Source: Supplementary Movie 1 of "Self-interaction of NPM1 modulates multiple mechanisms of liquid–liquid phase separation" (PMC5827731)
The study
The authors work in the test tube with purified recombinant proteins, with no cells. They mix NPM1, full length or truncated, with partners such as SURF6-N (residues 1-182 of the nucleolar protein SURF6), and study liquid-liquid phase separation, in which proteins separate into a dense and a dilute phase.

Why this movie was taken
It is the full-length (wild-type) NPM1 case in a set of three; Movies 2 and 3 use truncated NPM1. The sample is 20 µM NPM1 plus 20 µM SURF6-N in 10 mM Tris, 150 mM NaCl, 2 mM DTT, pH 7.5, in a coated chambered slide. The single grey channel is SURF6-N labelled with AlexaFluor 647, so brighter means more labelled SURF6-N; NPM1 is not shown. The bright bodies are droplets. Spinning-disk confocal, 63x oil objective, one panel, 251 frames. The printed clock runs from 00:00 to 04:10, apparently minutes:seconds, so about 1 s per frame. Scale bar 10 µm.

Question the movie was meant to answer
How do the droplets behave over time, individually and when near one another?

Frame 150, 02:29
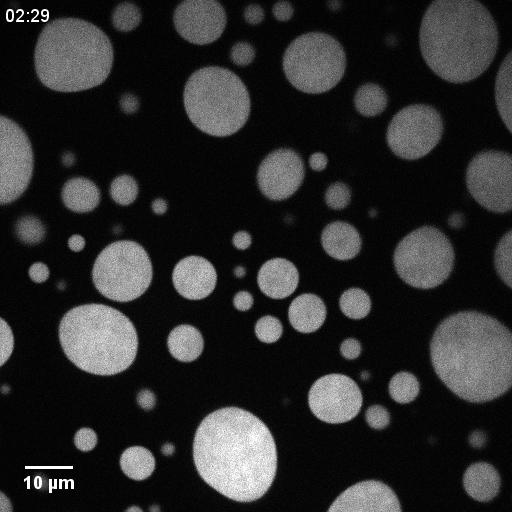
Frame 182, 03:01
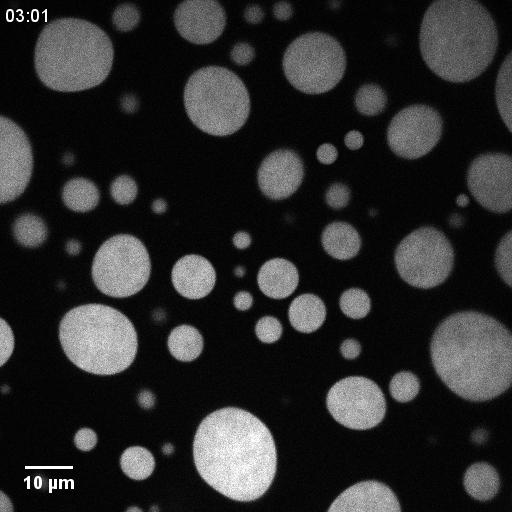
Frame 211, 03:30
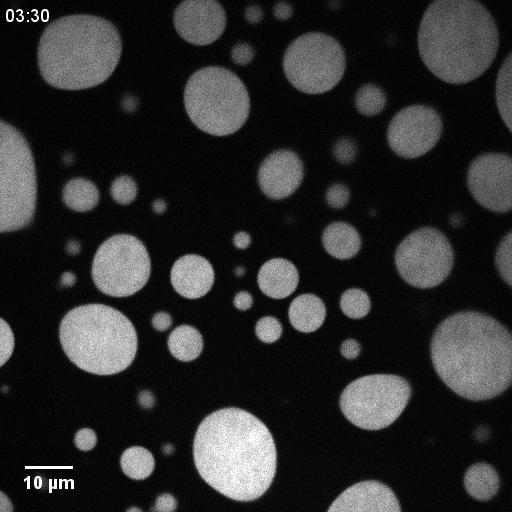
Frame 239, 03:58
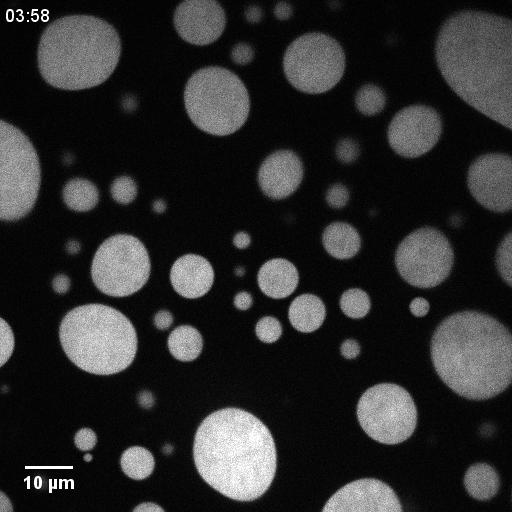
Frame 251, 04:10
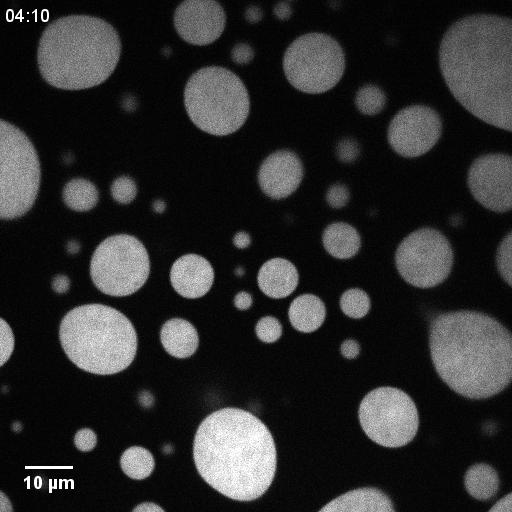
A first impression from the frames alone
Hovering droplets tend to fuse just after they attach: dimming comes before fusion. Frames: newcomers hover and jitter beside neighbours for many seconds without fusing. In three cases they dim abruptly, the jitter stops, and within about 2-10 s they are joined to a neighbour: the wandering newcomer and its companion fuse 2 s after the second one dims; the 2 µm newcomer dims and then joins its 4.5 µm neighbour; the 4 µm one dims and is later replaced by a hazy point on the large droplet. Inference: wetting the slide spreads a droplet sideways, so the feet meet at the glass. Attachment may therefore be the step that triggers fusion, rather than lateral collision in solution. Counterexamples exist: one left-centre newcomer attaches about 02:47 without fusing, and another appears to fuse at 02:41 without a clear dimming step.

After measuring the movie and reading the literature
Droplets stick, flatten, and sometimes fuse across gaps
In one movie, some settled NPM1 droplets abruptly dim and stop jittering, as if flattening onto the slide, and in 2 of 13 counted fusions of new arrivals a dimmed droplet then merged across about 2 micrometres of visible space, but 9 of the 13 fused with no earlier dimming.

Droplets of NPM1 and SURF6-N fall onto a coated slide. New arrivals come into focus as crisp discs and jitter, and the first reader noticed that some dim abruptly, freeze and fuse soon after. The proposed rule fails on count: dimming preceded 4 of 13 newcomer fusions, and 9 fused from the hovering state with no earlier dimming at one-second sampling.

The named events themselves are real. One member of the upper-centre pair loses about half its brightness from frame 186; its companion dims at 196-197; by 198 they are a single dim rod that rounds up. A 2 µm droplet dims and joins its neighbour within about three seconds. A 4 µm droplet dims at 241 and is being swallowed in the last frame. There are no splices or relevant drift.

What is the dimming? In three long tracks step size drops about tenfold, to the level of settled droplets; in a fourth the drop is smaller. In four droplets profiled, the centre fades while faint signal appears outside the former edge. A sphere slumping into a cap below the focal plane would do this. Defocus could also widen an edge, but would not let the pair meet across about 2 µm without moving together. Spreading to about 1.6 times the original radius would bring their feet into contact. Spreading and foot contact are inferred; no z-stack exists. This reading applies to 2 of 13 fusions.

Whether attachment raises the chance of fusion is unresolved. At gaps of 1-3 µm there were 2 fusions in 47 s soon after attachment against 3 in 252 s of hovering (p = 0.18); counting all attached time the excess vanishes (p = 0.81). Four of nine dimmed droplets were never seen to fuse, and another attached droplet waited about 50 seconds. Annotation was by hand and not blind. Other fusions in the field follow haze from droplets landing above.

Neither of the two truncated-protein movies repeats the sequence. Droplets dim often there, but most keep moving, some brighten again, and quick fusion is rare. Size, focal height and coating are uncontrolled, so no protein difference can be claimed.

The paper reports settling, coalescence and fusion at the coated surface; I found no mention of this sequence in the passages searched or Fig. 3. Spreading of condensates on slides is already known. What remains is a small timed example and a practical caution: a gap in one focal plane does not show that droplets are apart at the glass.

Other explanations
1. Hovering droplets touch a neighbour's sloping foot or flank without attaching first. For: 9 of 13 newcomer fusions show no prior dimming, most at apparent gaps near zero. Against for the two wide-gap cases: the droplets had already dimmed and were about 2 µm from the partner. Likely the main route for the other newcomers, 0.6; attachment and fusion within one second cannot be excluded at this frame rate.
2. A third droplet raining from above bridges neighbours. For: haze before the fusions around f91 and f104-106, and a sudden enlargement at f29-31. Against for the wide-gap cases: no haze at 6x gain. 0.1 for those.
3. Dimming is only vertical motion or focus change. For: dimming is often reversible in Movies 2 and 3; defocus also widens edges. Against in Movie 1: one-way, local, with arrest, and unspread spheres could not meet across about 2 µm. 0.15 in Movie 1.
4. Chance coincidence of attachment and fusion. Not excluded by the exposure test; the wide-gap geometry argues against it in two cases only.
5. Bleaching or quenching: against, the drop is step-like and local while neighbours hold their intensity. Below 0.05.

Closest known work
NEAREST OPENED: PMC10586374 (passages): macromolecular droplets with ultralow surface tension wet and spread over common slides. Same: spreading on a surface. Differs: aims at a repellent coating; no attachment-to-fusion timing in the passages read.
PMC11145189 (passages): Pluronic F127 on hydrophobic glass keeps condensates mobile; weak passivation allows spreading; anchored condensates stop moving, barely wet (161 degrees) and coalesce less. Same: coating, arrest. Differs: arrest there goes with less fusion, which counts against a general rule.
PMC11919390 (passages): contact angles of Ddx4N condensates on membrane, siliconized glass and glass. Same: sessile-cap geometry. Differs: static.
PMC8514506 (abstract only): fusion dynamics with optical traps.
PMC10439220 (abstract only): millimetre drops on oil-impregnated surfaces coalesce after attraction and lubricant drainage.
LEFT AS NEW: only a timed example of dim, arrest, then fusion across a focal-plane gap in a protein condensate, in 2 fusions. The search was small.

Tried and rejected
Fusion usually after dimming: rejected, 9 of 13 without it. Raised fusion rate after attachment: not shown. One p = 0.035 (gaps below 1 µm) rests on 3 attached seconds and was discarded. Repeat in Movies 2 and 3: not found. Track 24's 2.63 µm gap is a boundary error (0.5 µm); moving it leaves 2 mobile fusions at 1-3 µm and gives p of about 0.12 by hand, not rerun in the tool. Track 183, a late fusion of an attached droplet, was left out of the test; adding it would not help the 'just after' claim. Edge-width output in a check was mostly NaN, so printed profiles were read instead. Lobe brightness at fusion shows no dimming for 24, 83, 89 and 55; it cannot separate dimming from shape change for 133 and 168. Scale-bar tracks discarded. Not run: blind annotation, a randomised-time control, rates in Movies 2 and 3.

